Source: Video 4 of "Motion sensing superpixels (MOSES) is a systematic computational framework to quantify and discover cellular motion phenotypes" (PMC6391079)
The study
The authors culture two human oesophageal epithelial cell populations side by side in one well, separated by a 500 µm divider, remove the divider after about 12 h, film the sheets for days, and develop software (MOSES) that follows image patches (superpixels) by optical flow.

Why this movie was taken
It is a tracking test. Both sheets are EPC2, an immortalised normal squamous line, one dyed red (R), one green (G). A sparse third EPC2 population (B, blue; far-red dye, diluted 1:200) is mixed into the red sheet. Left column: images; right column: tracks drawn over images. Rows: TrackMate, a single-particle tracker, on the spiked-in cells (shown in grey; magenta tracks); MOSES with 10,000 superpixels on the same channel; spiked-in cell tracks inferred from the red sheet alone with 1,000 superpixels; all channels merged, with MOSES sheet tracks. One image per hour, clock printed, 0 to 144 h. Scale bar 500 µm. Serum condition is not stated.

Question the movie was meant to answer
How do individual cells within a sheet move over time, and how do the tracks from the different methods compare?

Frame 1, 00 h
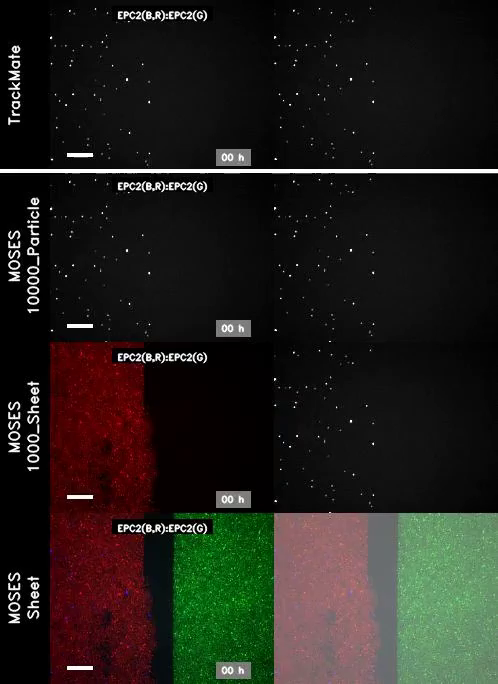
Two sheets of the same squamous oesophageal line, EPC2, face each other across a cell-free strip left by the divider. In other cultures, such keratinocytes hold together through cadherin junctions and desmosomes and crawl with actin-driven lamellipodia. A free edge releases cells there from contact inhibition, and their pull, passed through junctions, draws followers along. Because both sides are one cell type, the dyes mark origin rather than identity, so any asymmetry should reflect density or edge condition, not lineage.

The B-dyed cells are EPC2 too, so they should act as reporters of individual movement inside the R sheet. The test is whether each cell is carried with its neighbours, in which case sheet flow predicts its path, or wanders by swapping neighbours.

At 00 h the gap is open and the sheets have not met. The G sheet is dense with a straight edge, whereas the R front bulges into the gap along its lower half, where the strip narrows from roughly 500 to 350 µm; early spreading or uneven seeding could explain this. Dim patches behind that bulge are probably sparse or poorly dyed areas. B cells sit singly throughout the R sheet, a few at its margin, and none lie in the G sheet. No motion can be judged yet.

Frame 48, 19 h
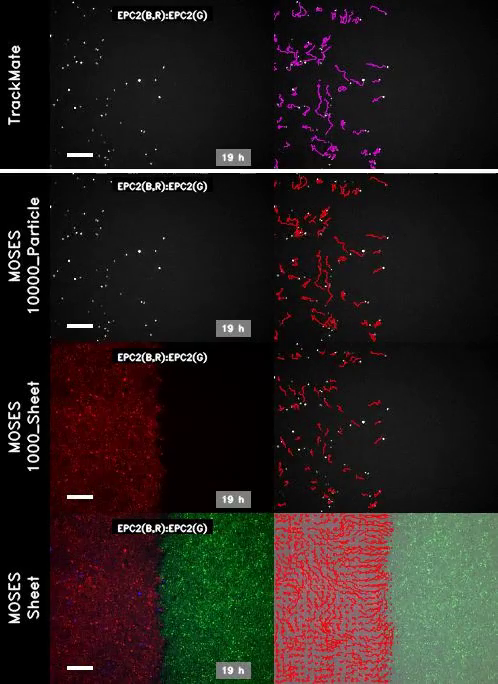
The two EPC2 sheets have closed the gap, meeting between about 16 and 19 h, and they did it as advancing sheets with few, if any, isolated cells ahead. Both margins barely moved at first, then sped up, most of G's advance coming after about 10 h. The lag is probably the time needed to polarise and build lamellipodia. By contact, R had gained roughly 300 µm where it was farthest back but only about 100 µm at the bulge, so its front straightened; G gained about 200 µm. The sparse patches filled in, probably by cell spreading and migration, with division possibly contributing.

B cells near the front were carried fairly directly toward the gap, as expected if free-edge pull guides followers. Deeper cells meandered, some travelling long distances parallel to the edge around the former sparse patches. TrackMate and particle MOSES largely agree, whereas sheet-inferred paths are shorter there: coarse patches average out local motion, or those cells slipped past neighbours.

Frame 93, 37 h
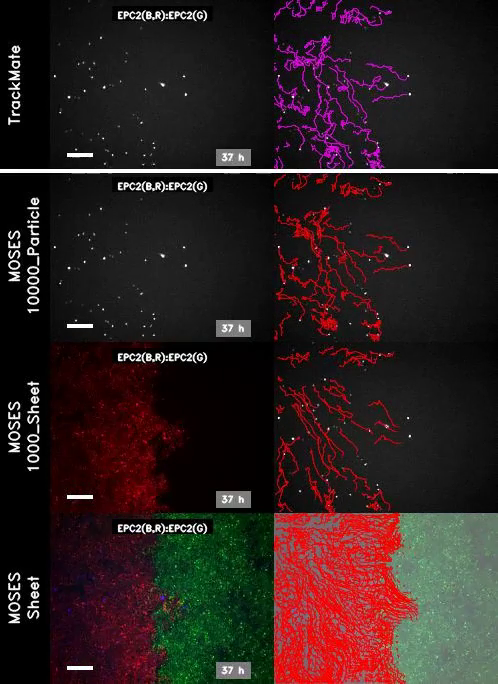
The two EPC2 sheets did not settle into a fixed boundary after meeting. R holds roughly at the contact line until about 25 h, then a tongue of R cells pushes some 400 µm into G by 37 h, while R beside the tongue stalls or retreats by about 100 µm. Contact therefore removed the free edge without arresting movement. Mixed R and G signal within the tongue suggests interdigitation or overlap, plausible between cells of one type with matching adhesion.

B cells at and behind the tip travel with the tongue, so it represents real cell displacement. Deeper B cells now stream obliquely toward the front and along it, and the R sheet tracks share that direction. This suggests junction-coupled collective flow, with the tongue forming where a stream meets least resistance, perhaps locally sparser G.

Sheet-inferred paths now capture this streaming, though smoothed, but still stop short of the B cells at the tip, where coarse patches probably average fast and slow neighbours.

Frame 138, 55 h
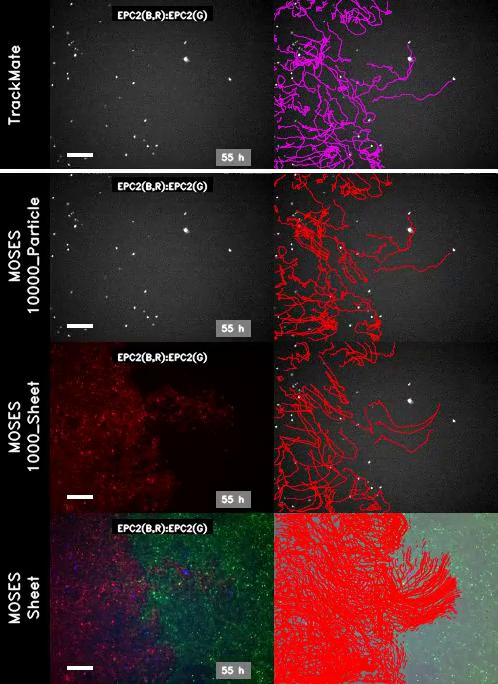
The two squamous sheets now flow apart while still joined, and faster than they closed the gap. From about 40 h most B cells behind the front turn round and stream away from G, then swing along the boundary after about 48 h, typically at 47 µm/h, more than twice their speed during closure. G meanwhile flows outward at roughly 40-60 µm/h and thins beside the lower boundary, as if stretched. In other cultures, confluent keratinocytes can move as millimetre-scale cohorts without a wound edge (HaCaT cells after serum restimulation, PMC6131553). What sets the direction here is not shown.

The R tongue reaches about 1.7 mm beyond its base. Its leading B cell advances at roughly 50 µm/h, but G ahead of it moves equally fast the same way. After its initial push, the tongue therefore seems largely carried within G while its base withdraws with R. That stretching would thin it, though dye dilution may dim it too, and G cells lie among R cells at its neck. Two other B cells in it turn nearly parallel to the original boundary, as the G beside them does.

Above the tongue, the interface shifts back by roughly 250-500 µm as R retreats and G follows. Lower down, R first retreats, then advances again by 55 h. Sheet-inferred tracks show the deep reversal and the tongue's turn, but not the split between its individual cells.

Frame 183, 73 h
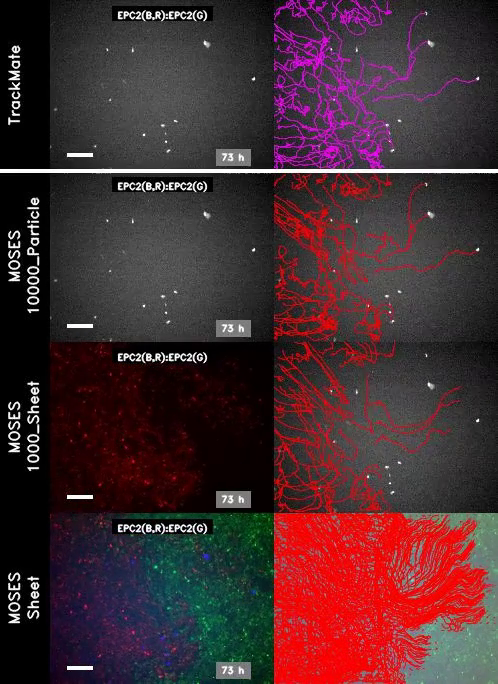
The R tongue is breaking up into scattered cells within G, while a second, broader front takes over lower down. The leading B cell slows to about 25 µm/h, half its earlier pace, and the G around it slows equally, so it still rides G's outward flow. G cells now fill the former neck, and only dim, dispersed R cells remain beyond it. Stretching by flows in different directions and neighbour exchange probably loosened the stream, although dye dilution would thin it too.

Below, the R sheet advances by roughly 400-700 µm as a continuous, sharper-edged bulge, and a loose group of B cells, having swung along the boundary, turns forward with it, each moving about 250-580 µm. Along the upper boundary, G's displacement of R has stopped and partly reversed. The three B cells in the tongue diverge, and one that had turned parallel to the boundary now heads obliquely forward. Flow therefore varies across the sheets rather than sharing one direction, and it is weakening: typical B-cell speed falls from about 45 to 25 µm/h.

Sheet-inferred tracks now splay as well, but end well away from the actual B cells. Far fewer deep B cells are visible, largely because the flow away from G and along the boundary carries them out of the field; dye dilution may contribute. Evidence there is thinning.

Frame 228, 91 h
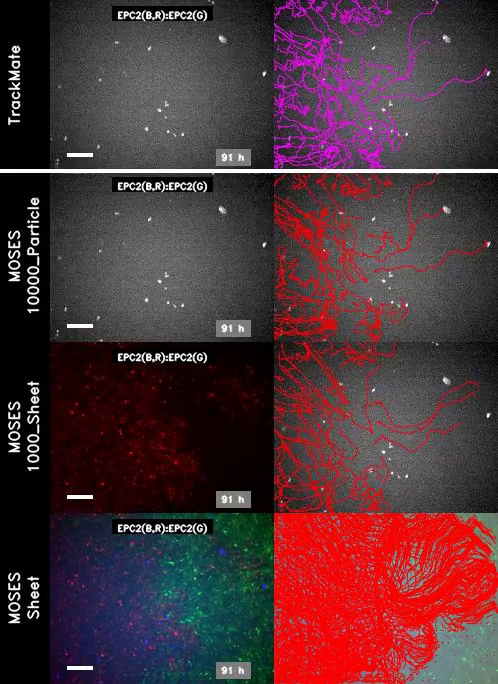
The R sheet has shifted from pushing outward to a slow circulation within confluent epithelium, shared with G. Behind the upper boundary R now moves toward G, displacing it by roughly 250-550 µm, with nearby B cells carried forward about 200-325 µm. Deeper B cells travel along the sheet toward that stream. The lower bulge advances a little until about 82 h, then stalls. Its B cells move forward, then along the boundary, then back, covering up to about 400 µm, and G beside the bulge drifts back with them by 91 h.

These lower B cells change direction together and rotate little about one another. They are therefore probably riding one limb of a broad swirl, a millimetre or more across and spanning the interface, rather than spinning in an eddy of their own. Persistent crawling by cells coupled elastically to their neighbours can produce such swirls (PMC7075903), though no force is measured here.

The leading B cell slows again, to about 12 µm/h, as the whole layer slows, probably through crowding. R cells from the old tongue persist as a loose patch cut off inside G, so cells carried there stayed behind.

Deep B cells still travel up to 450 µm, so crowding has not jammed the sheet. Sheet-inferred paths catch part of the lower group's curl, but still miss the B cells in the tongue patch.

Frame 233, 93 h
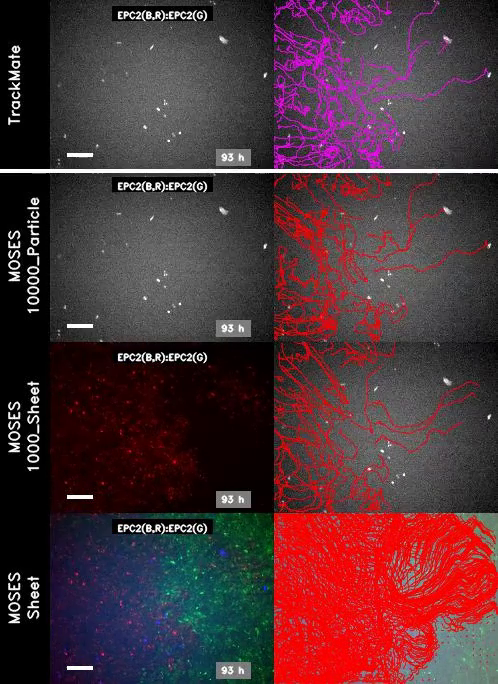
The squamous sheets continue the slow circulation described at 91 h, and neither the R/G boundary nor the loose tongue patch changes measurably in two hours. In the lower bulge, the B cell nearest G moves back about 50 µm and two upper B cells drift back and along the boundary by about 20-35 µm, a shared drift. Along the upper boundary, an elongated B cell advances about 40-50 µm, so the opposed limbs of the swirl probably persist. The leading cell in G keeps its slow pace.

One exception is a B signal at the lower group's edge: it lies about 190 µm farther along the boundary at 92 h than at 91 h, then barely moves, while neighbours shift only tens of micrometres. Crawling within a junction-coupled sheet is an unlikely cause. A loosely attached or shed cell may have been displaced above the layer, or one signal was lost as another appeared. Hourly images cannot distinguish these, so this jump is weak evidence for cell slippage within the sheet.

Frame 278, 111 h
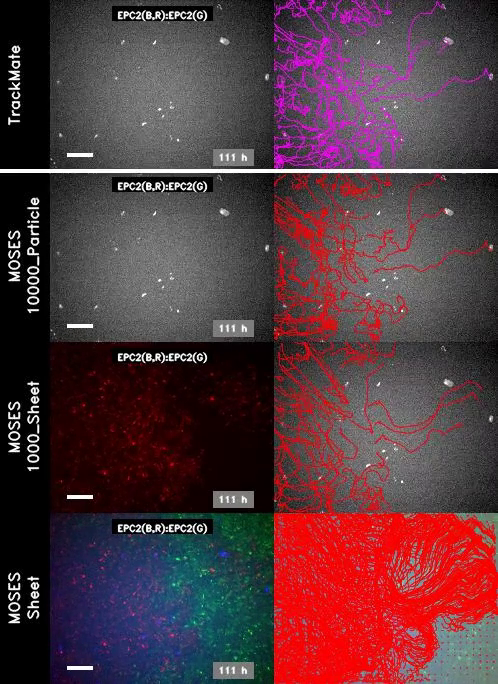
The squamous sheets have slowed markedly, typical B-cell speed falling from about 15 to 7 µm/h. Neither population gains much ground: the lower R bulge holds its position, while R along the upper boundary creeps forward by up to about 200 µm, leaving a somewhat straighter interface. The leading B cell has almost stopped inside G, at about 2-3 µm/h, and another B cell in the tongue patch moves similarly little. The patch of R cells persists. Crowding and maturing junctions probably restrain crawling, though neither is measured here.

The broad swirl dies away. Its upper limb carries two deeper B cells about 250 µm toward G, mostly before 102 h, and they then slow. In the lower bulge, the cell nearest G drifts back until about 102 h, then turns forward and along the boundary, while most others end close to where they began.

Of the three B signals at the lower group's edge, two remain. The third, which jumped at 92 h, leaps on by as much as 200 µm in an hour after 94 h, reaches the field margin at 97 h and is gone at 98 h. It was most likely a detached cell adrift above the layer. Existing tracks extend little, making this interval a weak test of the methods.

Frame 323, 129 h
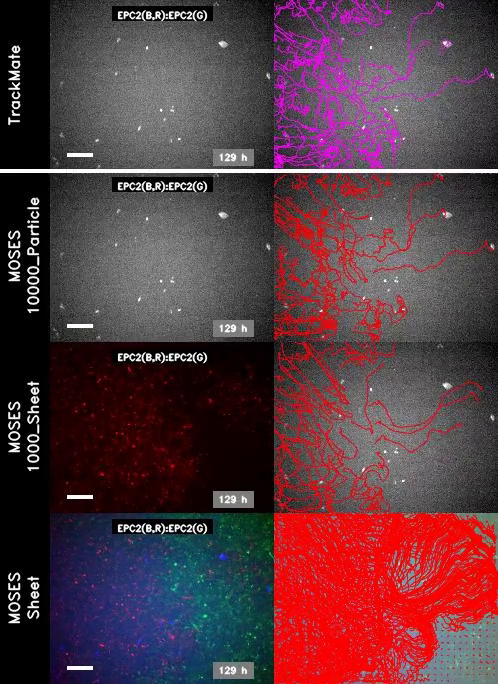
The squamous layer remains close to standstill, but its residual motion has turned: R cells behind the upper boundary now drift back from G. Two B cells there retreat about 100 and 165 µm, and another behind the lower bulge moves about 125 µm back and along the sheet. The R/G interface recedes slightly at most, so R's earlier creep forward there was not sustained. With no free edge to set direction, small pull imbalances passed through junctions probably steer such reversals.

Elsewhere crowding and mature adhesion could explain the stability. B cells in the lower bulge mostly shift only about 30-65 µm, and the leading cell in G still creeps at about 2-3 µm/h. The detached R patch also persists. Deeper B cells drift by up to roughly 90 µm in opposing directions, which suggests local rearrangement rather than streaming. The tracks barely lengthen, so again this interval hardly separates the methods.

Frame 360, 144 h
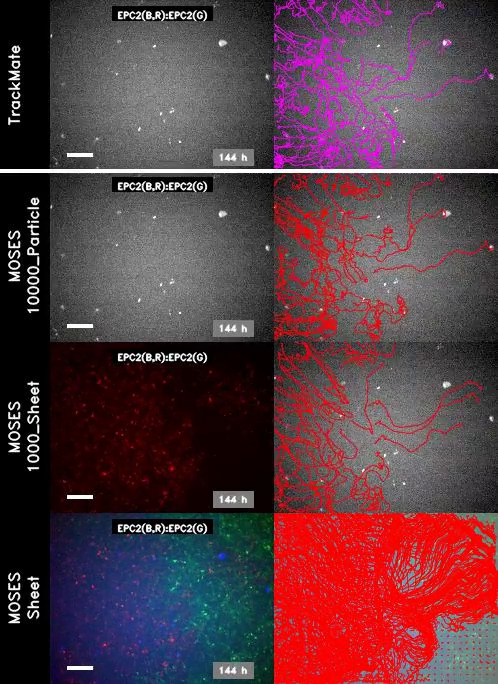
The squamous layer ends the movie nearly immobile, with local shifts but no sustained advance by either population. One B cell behind the upper boundary moves about 150 µm back toward G, mostly between 134 and 139 h, and then halts while other B cells nearby stay put. Its retreat seen at 129 h was therefore not lasting, and this brief episode looks more like neighbour slippage or a small local imbalance of pull than renewed streaming.

B cells in the lower bulge shift by about 65 µm or less, and the leading cell in G has no measurable net movement. The brighter B signal in the tongue patch becomes rounder without travelling, perhaps from protrusion loss or rearrangement in a small clump.

The lower R bulge and detached patch persist, so the rearranged layout outlasts the flow that made it. Crowding and mature adhesion probably hold it, although fading R dye limits the evidence. Sheet flow captures the main streams, but it does not recover every cell's path where neighbours separate.

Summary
EPC2 squamous cells move as coupled sheets whose members can still change neighbours. Adhesion probably passes pull from cell to cell, while lamellipodia drive crawling; neither is imaged here. After a slow start, R and G closed the gap by about 16-19 h. Contact removed the free edge but did not stop movement; B cells sped up afterwards, from about 10-20 µm/h during closure to nearly 50 µm/h at 42-54 h. From about 25 h an R tongue entered G. After about 40 h most of R reversed and flowed away from G, then along the boundary, while G flowed outward. The tongue, carried at about G's own speed (roughly 50 µm/h), stretched to about 1.7 mm by 55 h, then broke up as G cells filled its neck, leaving a detached R patch by 91 h. A broader R bulge advanced lower down by 73 h, then stalled as a slow swirl, a millimetre or more across, formed over both sheets. Movement fell markedly by 111 h and was nearly absent by 144 h, apart from brief local shifts. Crowding and maturing junctions probably explain the slowing. The two populations shared no stable early boundary, but the rearranged layout persisted once flow stopped.

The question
The movie answers this partly. B cells near the edge first moved toward the gap while deeper ones meandered (19 h); many then streamed obliquely (37 h), reversed together (40-55 h), splayed, circulated and slowed (55-111 h). TrackMate and particle MOSES broadly agree, clearest for the long paths into G, but each loses cells: particle MOSES draws no path to several B cells of the lower bulge (91-111 h). Sheet-inferred tracks recover the main streams, reversal and tongue's turn, but are smoother and end away from the actual cells there. Motion is therefore collective with individual departures. Agreement is judged by eye, deep tracks overlap, many B cells leave the field between about 40 and 70 h, and little moves after 111 h, so accuracy per cell remains unmeasured.

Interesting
1. R cells ended deep inside G although both are the same line. A short push followed by transport in G's outward flow fits best; why the tongue started is uncertain. The paper's other EPC2:EPC2 films show deformed, mixed interfaces but no comparable detached patch. Replicates with swapped dyes, controlled densities and traction-force maps would test this.

2. The sheets moved fastest a day or more after closure, in opposite directions, then slowed to near standstill. Release of stored strain, or pull toward space outside the field, could drive the reversal; jamming, junction maturation, differentiation or medium depletion could end it. I am confident of the speeds, not of the mechanisms. Wider fields, nuclear counts, fresh medium, blocking division, or a late scratch would separate these.

3. Scattered R cells stay bright while most of the R sheet fades; the contrast between them roughly doubles over the movie, much of it before 40 h. They may divide rarely or have begun differentiating, but uneven loading is already visible at 00 h and display scaling is unknown, so confidence is low. Tracking dye per cell with a nuclear marker, EdU labelling and involucrin staining would test it.

